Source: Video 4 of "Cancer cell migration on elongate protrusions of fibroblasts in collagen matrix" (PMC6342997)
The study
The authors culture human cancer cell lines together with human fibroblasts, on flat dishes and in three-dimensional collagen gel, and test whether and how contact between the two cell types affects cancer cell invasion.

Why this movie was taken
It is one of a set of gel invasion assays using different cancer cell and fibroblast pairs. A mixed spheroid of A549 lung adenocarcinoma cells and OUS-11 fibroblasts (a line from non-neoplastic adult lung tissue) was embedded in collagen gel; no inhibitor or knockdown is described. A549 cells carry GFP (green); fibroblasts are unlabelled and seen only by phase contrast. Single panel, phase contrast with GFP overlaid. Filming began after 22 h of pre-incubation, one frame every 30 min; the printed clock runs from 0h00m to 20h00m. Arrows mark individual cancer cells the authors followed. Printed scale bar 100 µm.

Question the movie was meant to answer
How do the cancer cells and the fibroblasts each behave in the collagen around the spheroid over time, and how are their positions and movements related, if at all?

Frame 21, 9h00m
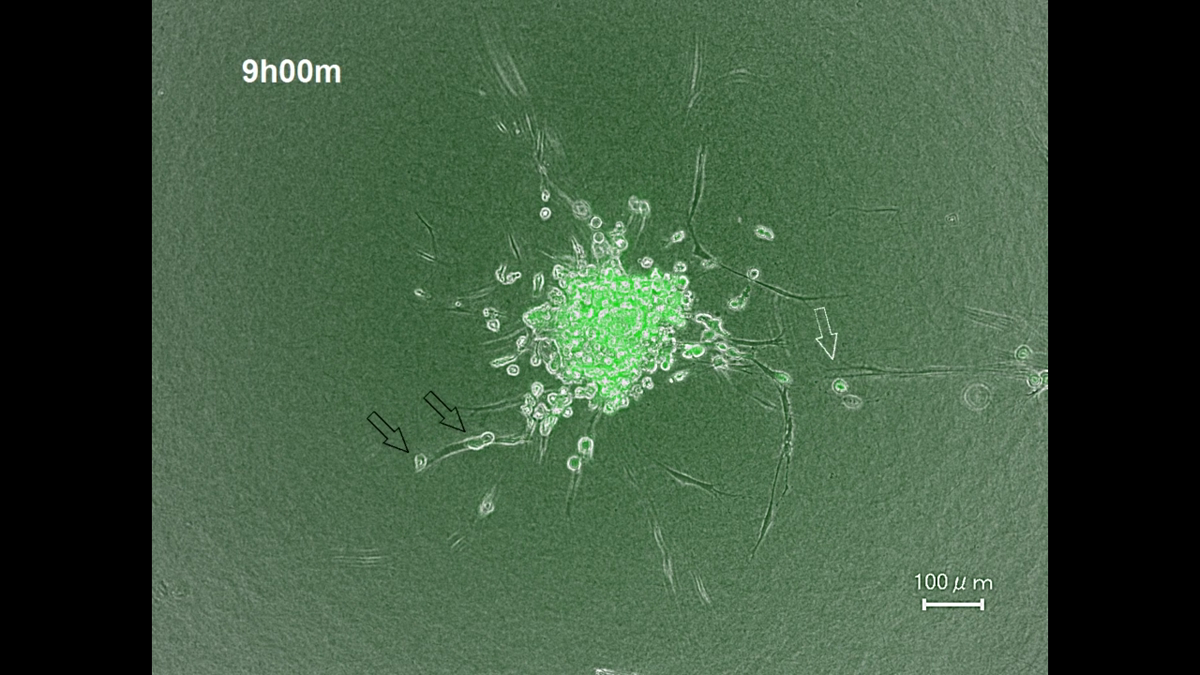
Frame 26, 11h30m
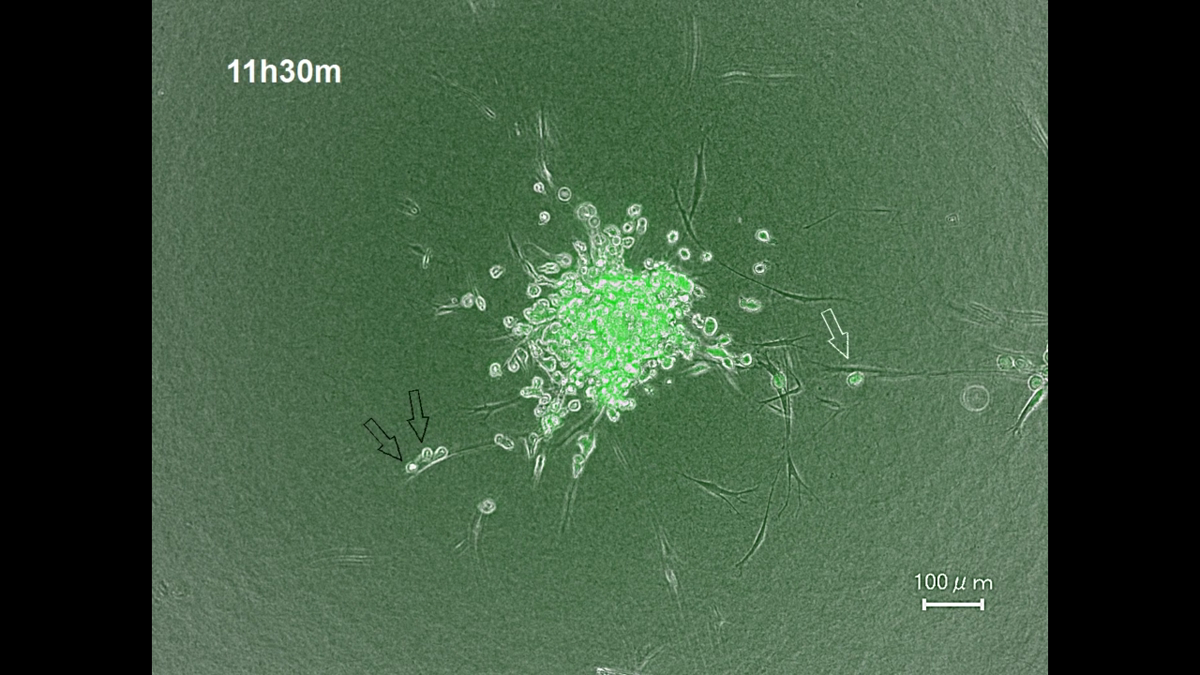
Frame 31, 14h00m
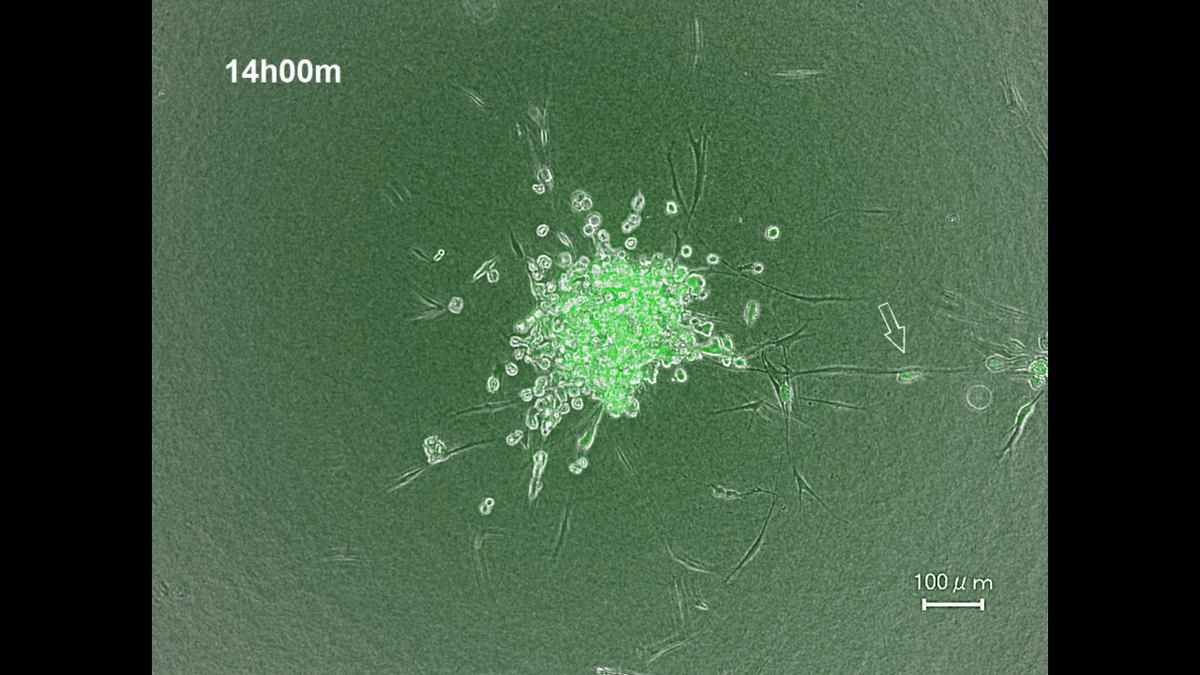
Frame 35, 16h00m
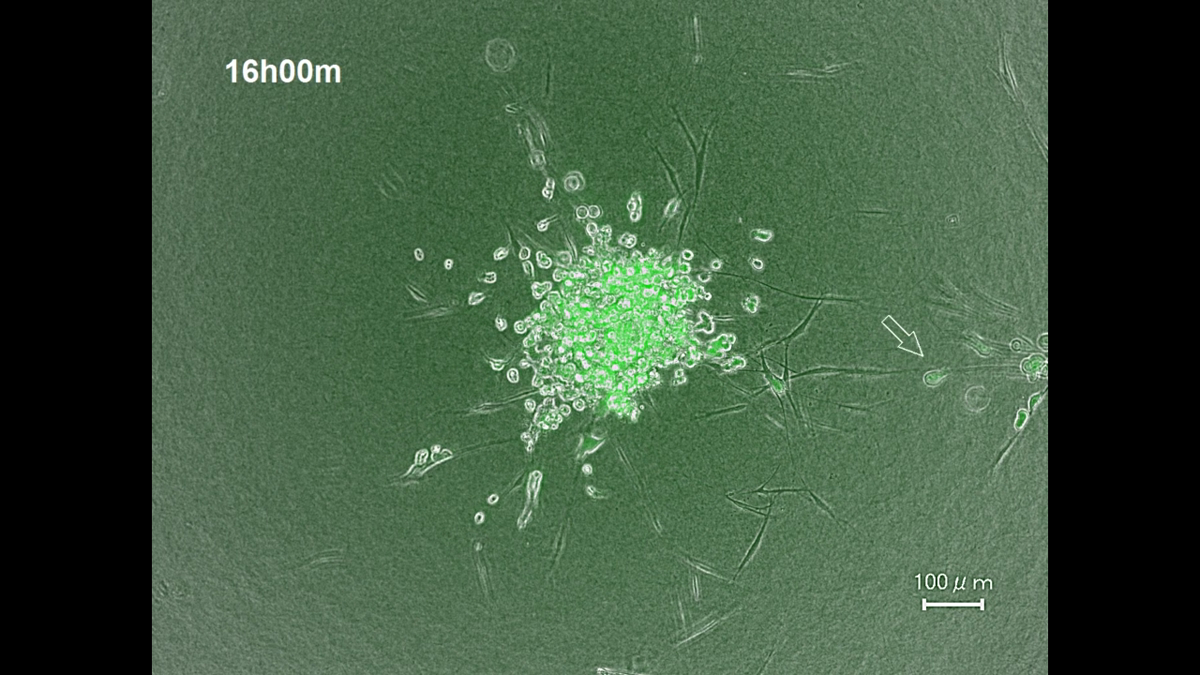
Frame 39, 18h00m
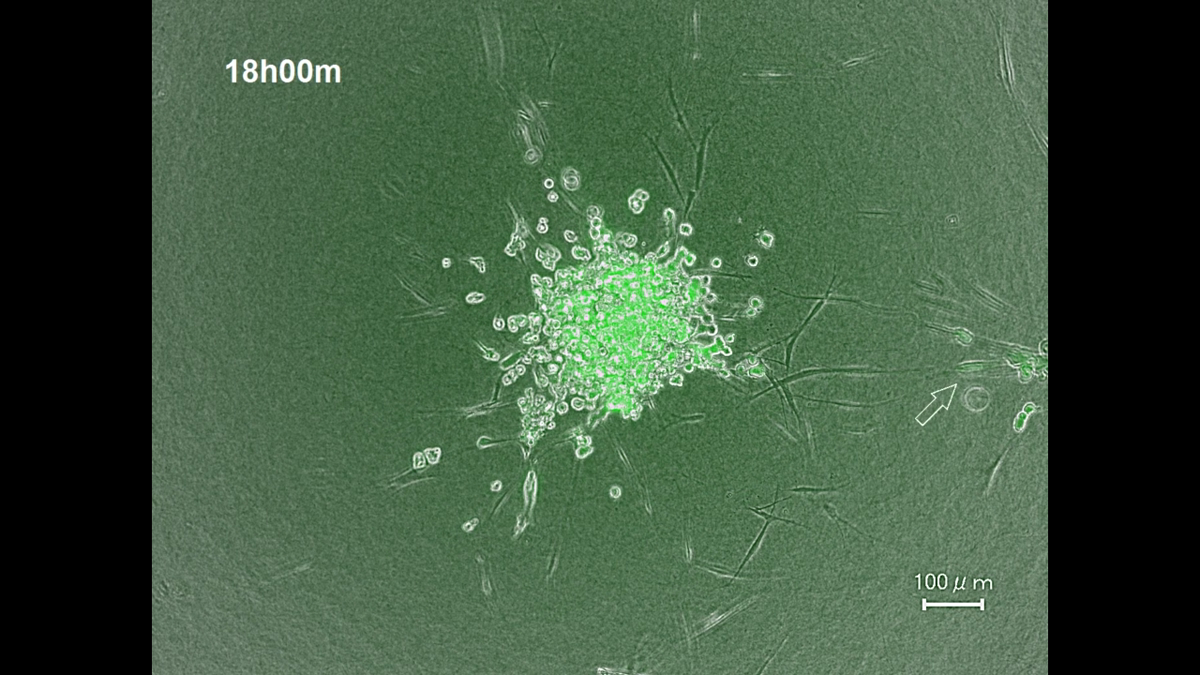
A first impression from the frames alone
A fibroblast bridge may let A549 cells pass between separate tumour cell groups, in both directions. Seen: a fibroblast process grows in from beyond the field edge toward the spheroid. The arrowed GFP-bearing daughter moves onto it by about 10h30m, travels the opposite way and joins GFP-bearing cells at the edge by 19h00m. At least one cell of that edge group moves toward this spheroid on neighbouring processes. Inference: fibroblasts from two foci can connect them and allow exchange of cancer cells, which is different from one-way outward invasion. The edge group's source lies outside the field, so a second spheroid is probable but not shown.

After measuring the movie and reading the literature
Cancer cell rides fibroblasts to another tumour-cell group
One lung cancer cell stalled in collagen until it met a fibroblast arriving from outside the picture, then crawled along it the opposite way and reached another group of cancer cells; no cell from that group was seen to complete the journey back.

Two limits come first. The source of the edge group lies outside the field and depth was not recorded, so 'bridge between two spheroids' cannot be proven here. And the claim of traffic in both directions was tested and failed: 0 of 2 followed cells from the edge group reached this spheroid.

What is seen, in one cell, is this. A fibroblast process enters from the right edge with its tip leading toward the spheroid, from about x=964 at 1 h to about 780 by 13-15 h. It is best called a migrating fibroblast that briefly links both sides: contrast covers at most 91% of the gap, and the thick body later shortens toward the spheroid. The arrowed cell, born of a division at about 3-5 h, stalls for 2.5 h at 2 µm/h. At 10h00m-10h30m it shifts onto the incoming fibroblast and then travels 257 µm to the right in 8.5 h, against the fibroblast's advance. It merges with the edge group at 19h00m, after which it cannot be followed. Two of two cells without visible fibroblast contact moved no more than 27 µm net. Drift is excluded.

The edge group came in from the right: the gap holds no green signal through frame 18, in a test that detects the known cell. A second spheroid is the likely source. The paper's Fig. S4f shows neighbouring A549/OUS-11 spheroids in one field with fibroblasts between them, and Methods place many spheroids in each gel.

Return movement is partial: one cell goes about 170 µm on a separate strand, with a pause, and ends about 280 µm short; another goes aside and stops. In Video 5, with a second group and a fibroblast network, the one gap cell wandered back and forth and did not cross. Videos 3 and 7 show no linked second group.

The paper already shows this cell in Fig. 3c as migrating on four fibroblasts in sequence. The figure ends at 14 h and its crop leaves out the edge group. The nearest other paper I opened, PMC6590889, has fibroblasts scaffolding the fusion of tumour aggregates. What remains is one cell boarding a fibroblast from elsewhere and travelling against its advance to another group.

The ordinary reading suffices: cells follow whatever fibroblast they touch, and strings of neighbouring foci overlap. Attraction by the group, the molecular cause and collagen tracks are untested. This is a modest lead for a two-colour, two-spheroid experiment.

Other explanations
1. Two-way exchange between foci: 1 rightward arrival, 0 of 2 leftward; not shown in this movie. 10% that a return completes later here.
2. Attraction by the edge group rather than passive string-following: for, the last leg is fastest (39 µm/h) and the cell elongates toward the group; against, the nearby spheroid's reciprocating cells show that direction on strings is not fixed. n=1, no cue measured. 15%, not exclusive.
3. Cell and process in different planes: for, no z was recorded; against, the shift onto the process coincides with the start of movement, and the cell then holds y 374-378 along it. 10%.
4. Edge cells left this spheroid earlier and are returning: against, no GFP in the gap in f3-18 and fibroblasts enter pointing inward; escape in the 22-h pre-incubation not excluded. 5%.
5. Pulled along a collagen track rather than crawling on the fibroblast: the cell stretches and rounds, favouring crawling; for, between about f34 and f38 it moves where only a faint thread is visible. 15%.
6. Drift or splice: excluded.

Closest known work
Nearest opened, outside the source: PMC6590889. Activated fibroblasts scaffold MDA-MB-231 aggregation and coalescence in Matrigel, with directional movement of cancer cells 'towards and along' elongated fibroblasts. Same: fibroblasts as tracks that bring cancer cells to groups. Left as new: a single cell from one mixed spheroid boarding a fibroblast that comes from elsewhere and moving against its advance to another group, in collagen (1 event).
PMC6342997 (source, opened): the same cell and hand-over between fibroblasts; no second focus discussed.
PMC4366230 (opened, passages): bridges between tumour aggregates made by tumour 'probe' cells that contract and pull aggregates together; no fibroblasts, no traffic.
PMC8375131 (abstract only): fibroblast-led migration from mixed breast spheroids.
PMC5496969 (abstract opening only): fibroblasts migrate in bioprinted co-culture with tumour spheroids.

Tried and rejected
Against my reading: 0 of 2 leftward cells arrived; Video 5's gap cell did not join the edge group (I first read it by eye as meeting it; tracking leaves 24 px, about 40 µm, between them); the process never covers the whole gap (peak 0.91); the cell's last part runs on a faint thread; the cell may have turned back after 19h00m.
Method faults: the first ridge control was contaminated by moving arrows and debris and replaced, whose late control bands again contain cells, so the threshold is pooled and conservative. The first GFP window began at x=800 and missed the mother cell at 785; a check finds it. The script for off-string cells stopped at a third candidate, before its planned re-track of the arrowed cell, so the arrowed speed rests on a check positions.
Literature searches found no report of single cells passing between spheroids on fibroblasts; keyword search of open papers is limited.

